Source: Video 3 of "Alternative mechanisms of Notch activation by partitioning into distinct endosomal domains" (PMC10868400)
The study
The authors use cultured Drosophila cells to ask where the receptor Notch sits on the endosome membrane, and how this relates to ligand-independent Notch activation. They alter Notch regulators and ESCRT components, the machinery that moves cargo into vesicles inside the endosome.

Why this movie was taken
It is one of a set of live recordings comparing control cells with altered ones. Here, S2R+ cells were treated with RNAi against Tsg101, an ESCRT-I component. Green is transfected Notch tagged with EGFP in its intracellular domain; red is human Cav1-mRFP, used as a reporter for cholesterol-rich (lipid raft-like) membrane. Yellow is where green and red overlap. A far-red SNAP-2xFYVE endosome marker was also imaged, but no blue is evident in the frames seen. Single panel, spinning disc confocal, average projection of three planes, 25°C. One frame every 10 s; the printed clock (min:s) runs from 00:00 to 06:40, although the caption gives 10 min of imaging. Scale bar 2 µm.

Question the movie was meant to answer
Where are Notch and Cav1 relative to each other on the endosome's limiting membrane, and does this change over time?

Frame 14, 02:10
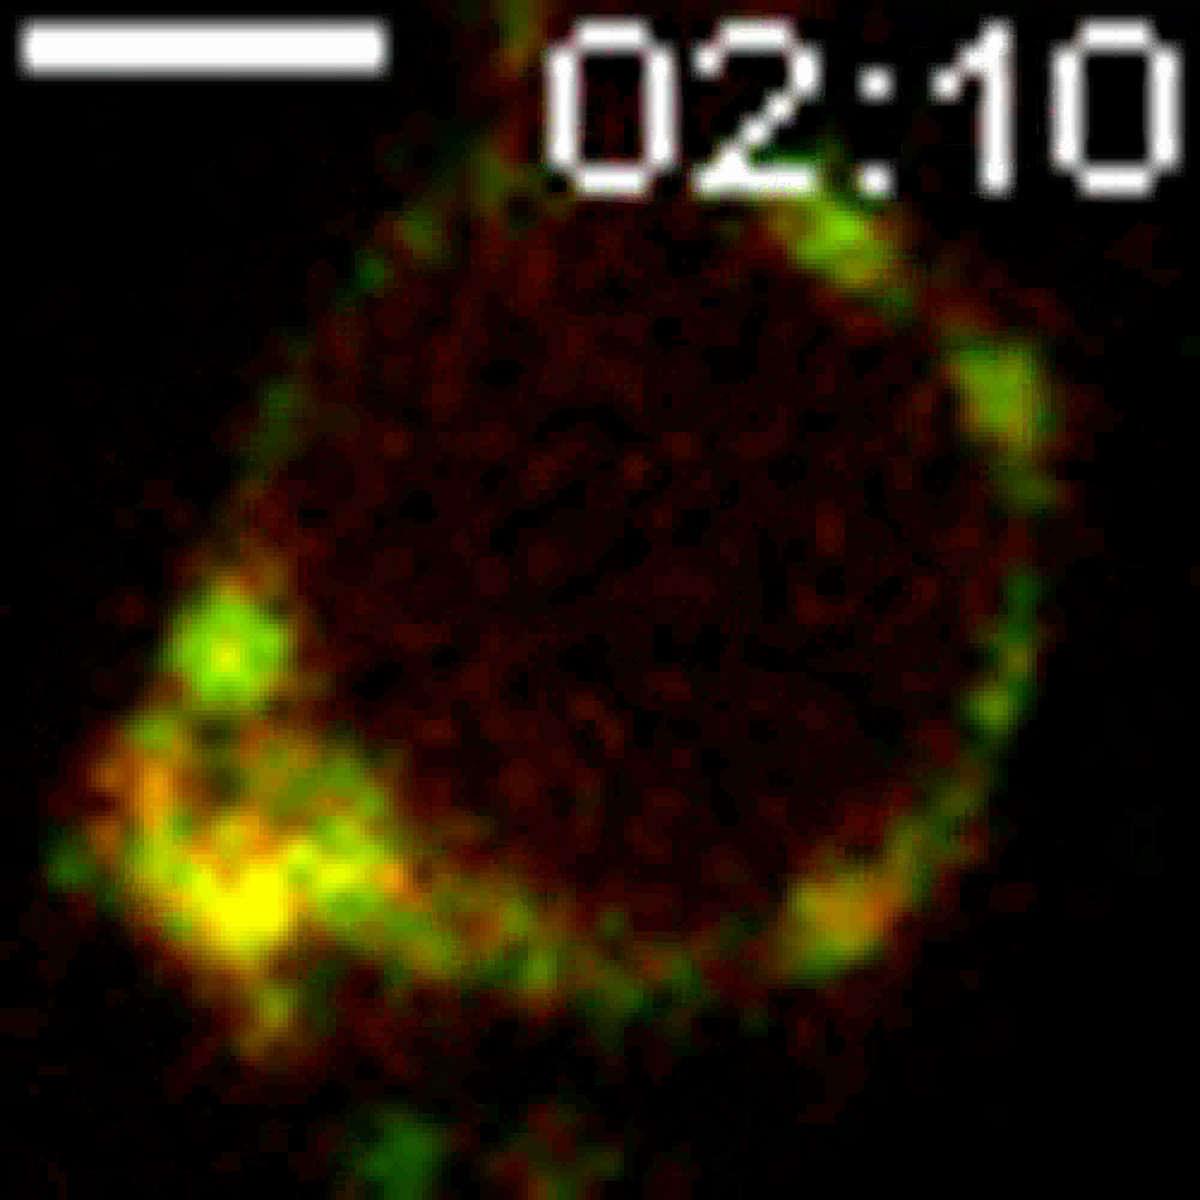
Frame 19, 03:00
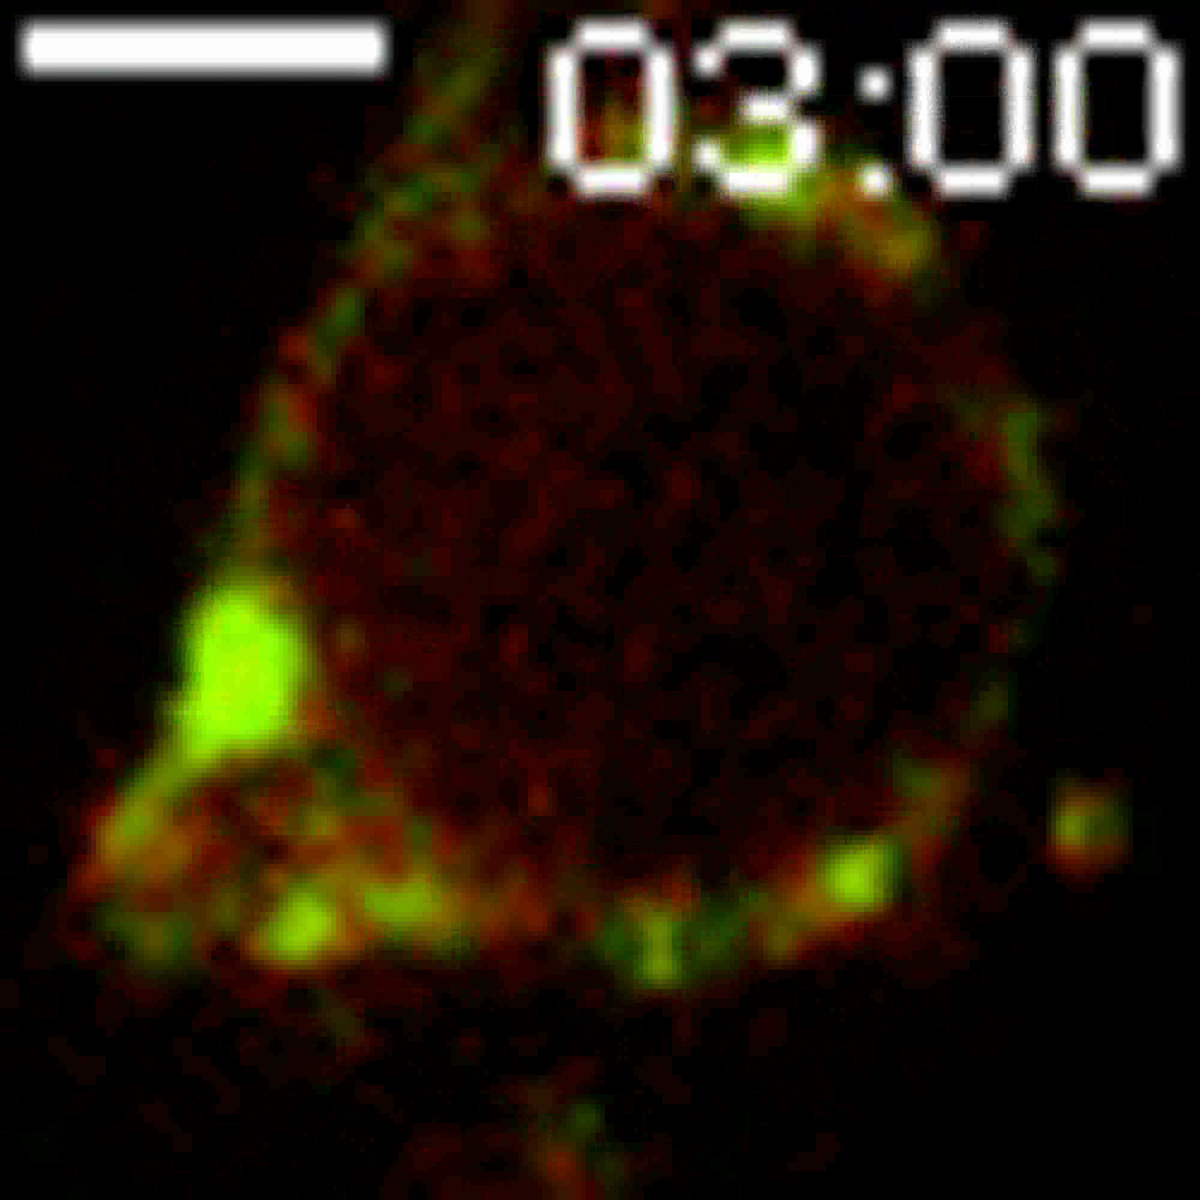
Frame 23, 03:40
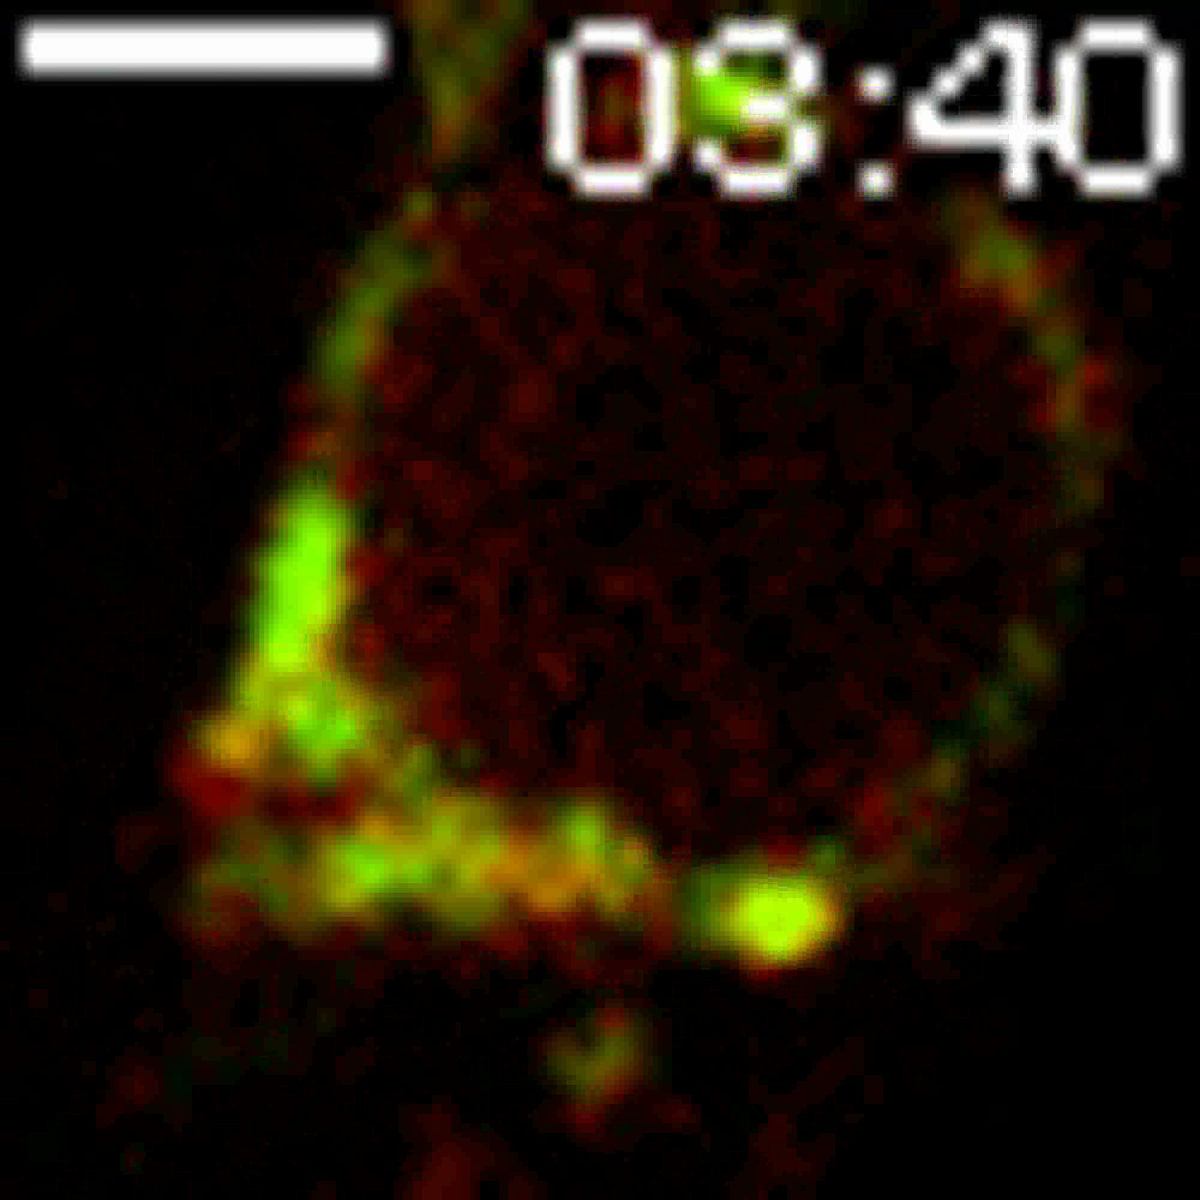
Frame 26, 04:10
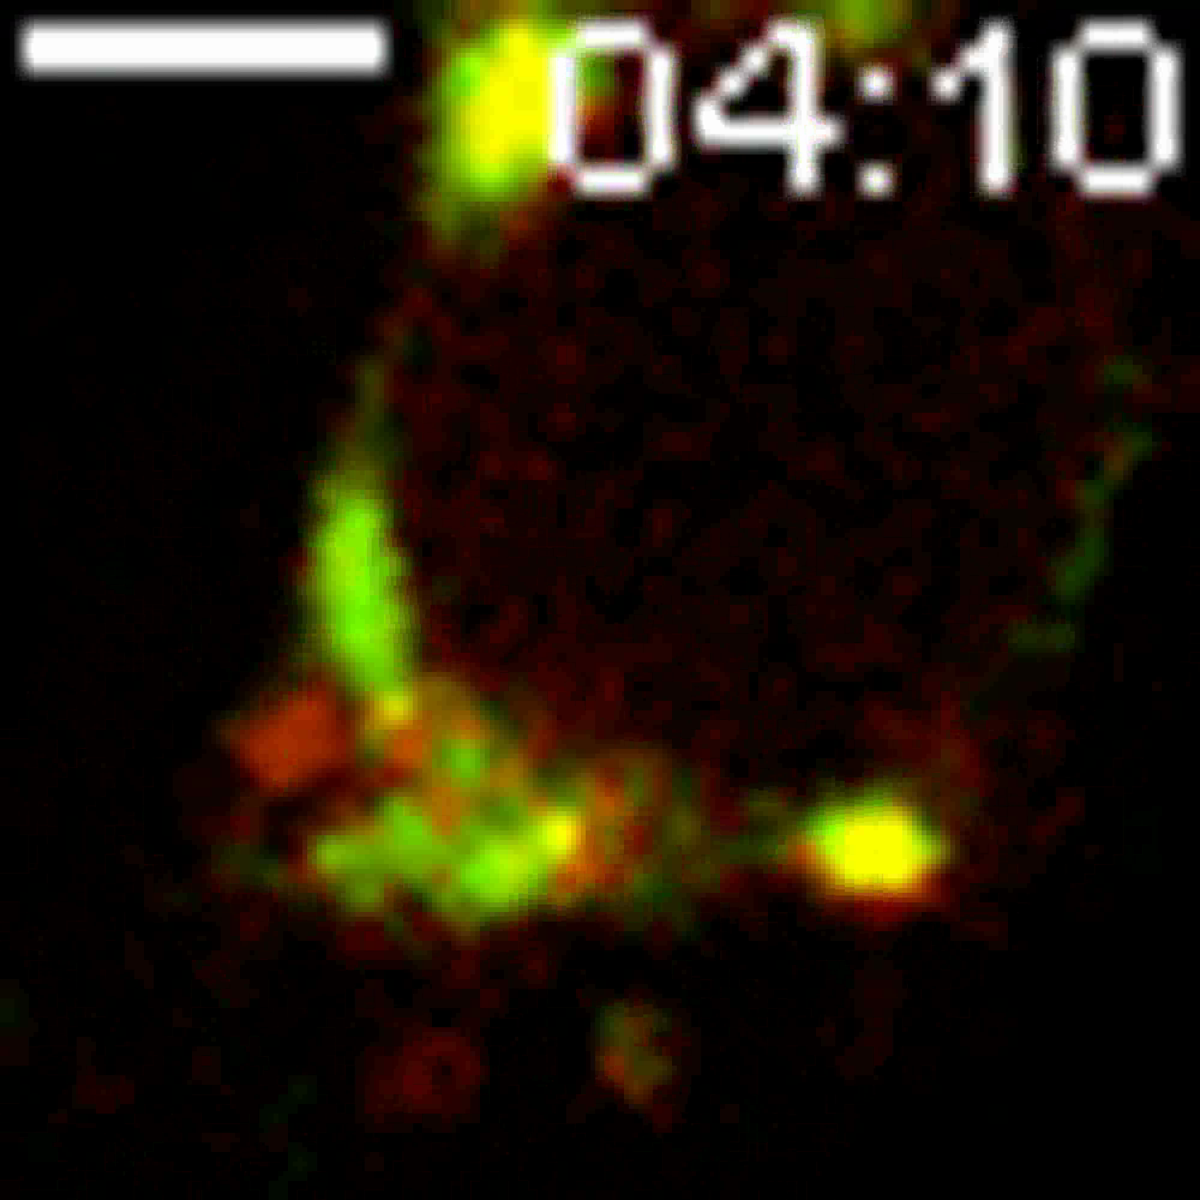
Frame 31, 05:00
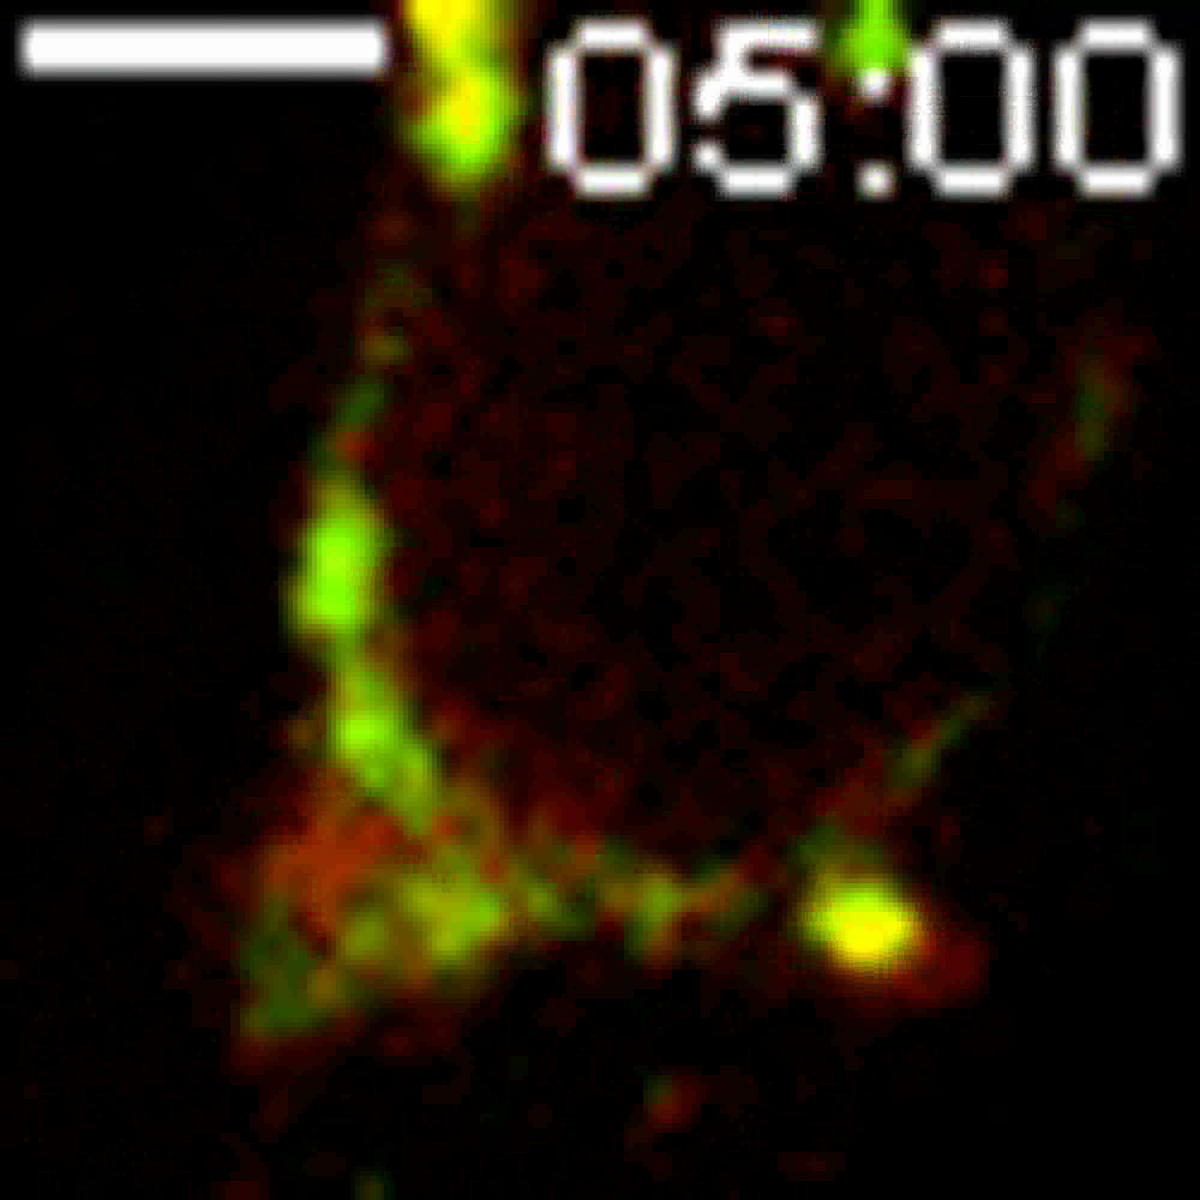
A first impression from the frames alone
A Cav1-rich, Notch-poor body may stay attached to the corner for over two minutes. The notes describe this material as separate episodes (02:20-02:50, 03:40, 04:10, 05:00). Seen in frames: a Cav1-dominated patch lies at the outer side of the corner at 02:20, 02:40, 02:50, more faintly at 03:10-03:20, then at 03:40, 04:00, 04:10, 04:20, 04:30 and 04:40, and keeps its place relative to the corner as the endosome drifts. Inference: this could be one tethered compartment. If so, strong Cav1/Notch segregation lasts minutes, much longer than the 10 s far-side patch, but may lie between two compartments rather than within one limiting membrane. mRFP bleaching works against detecting such a body, so it cannot create it. The 10 s interval and weak frames leave identity between frames uncertain.

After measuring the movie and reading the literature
Caveolin-rich spot seen beside an endosome corner
In one cell depleted of Tsg101, a small spot rich in the raft reporter caveolin and mostly poor in Notch is seen twice, for about 20 s and 50 s, at nearly the same place beside one corner of a drifting endosome, with a faint minute between, so one attached vesicle cannot be told from two visits.

Three things this claim needs could not be tested: whether it is one object through the faint minute, whether it is tethered, and whether its membrane is separate from the rim. The movie has only two merged colours, three averaged planes and 10 s steps, and FYVE is printed only at 00:00.

What is seen is narrower. In one endosome, a red-rich maximum stands about 1 µm outside a fitted circle, against the tapered corner, in 9 of the 17 frames named (16-18 and 24-29). By eye, a dark gap separates it from the Notch-weighted rim in some of them. Its red/green ratio is more than twice that of the rim in 7 of the 9.

It is unlikely to be a halo or colour shift. Red not explained by blurred, shifted green exceeds every comparison window in 15 of 16 frames from 02:10 to 04:40, with one near-tie. That test favours the site somewhat, since the corner was left out of the fit. The colours are aligned to within a 0.057 µm pixel. From frame 16 to 29 the site moves with the endosome (x correlation 0.93); over all frames it is weaker (0.80), and the peaks were chosen near an expected position.

Several measurements go against one lasting body. It is not distinct in frames 19-23; a strict linker gives two tracks; steps relative to the endosome reach 0.68 µm; green at the site swings from near zero to moderate; and excess red is found there also in frames 10-13, 33-35 and 38, so the outer corner may simply tend to be Cav1-rich. The 05:00 patch sits elsewhere. Two visits, or a fold of the rim, explain the data about as well as one vesicle.

Other movies give loose support. A Cav1-rich spot stays near the rim in 3 of 4 (control, Shrub RNAi, Vps4EQ), one hand-picked spot each, but clearly travels with the endosome in only 2, and those may be rim domains. Nothing ties it to Tsg101.

The paper's Fig. 7A shows the spot without comment. Its claim that Notch stays in Cav1 regions is measured on Notch spots and is not challenged. Vesicles docked on endosomes are known in other systems. What remains new is one unannotated spot; the raw stack with FYVE would say what it is.

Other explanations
(a) Two or more vesicles at the same corner, 0.35 (overlaps with the separate-compartment reading). For: split track, variable green, other red-rich puncta 1.3-1.9 µm outside the rim at 97-119° in many frames. Against: both bouts lie within about 0.3 µm radially and 9° of each other.
(b) Cav1-rich fold, tubule or generally red outer side of the taper, 0.35. For: three-plane average, green strands reaching the site in 19, 24 and 30, red excess at the site in 10-13, 33-35 and 38 as well. Against: gap by eye in 17, 18, 29.
(c) Red halo, misregistration or display, 0.05: residual test and sub-pixel offset, saturation under 1% of pixels in these frames.
(d) Motion between sequential channels, 0.05: not measured; acquisition order within a time point is not stated in the passages I read.
(e) Bleaching: mean red falls about threefold; it dims but cannot create the spot.

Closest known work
Nearest, opened: PMC10868400 (source). Same markers; Cav1-rich domains separated from Notch on the rim with Dx, Shrub RNAi and Vps4EQ. Left as new: only an unannotated Cav1-rich, mostly Notch-poor spot about 1 µm outside the fitted rim at the corner in one Tsg101 RNAi endosome.
PMC9359993 (opened, passages): Rab5/Rab11 vesicles dock on sorting endosomes by kiss-and-run with residence times in 4 s or 7 s steps; other markers, worms and HeLa.
PMC8186482 (opened, passages): vesicles tethered around MVBs in VAMP7/VAMP8 knockout HeLa cells by EM; no Cav1, Notch or ESCRT-I live imaging.
PMC12143387 (abstract only): HOPS-dependent tethering lock in Drosophila cells lacking Syx17.
PMC4935465 (abstract only): Drosophila miniCORVET tether.

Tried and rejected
Red-share thresholding failed: lumen haze dominated. Red-excess by angle was high over the whole lower-left sector and round bright yellow spots, so could not isolate a body. Strict linking gave two short tracks, not one. V2 endosome-relative tracking failed and V1 did not show tighter endosome-relative position. Circle fits are weak after about frame 31. Searches found no report of this exact body; a limited search.

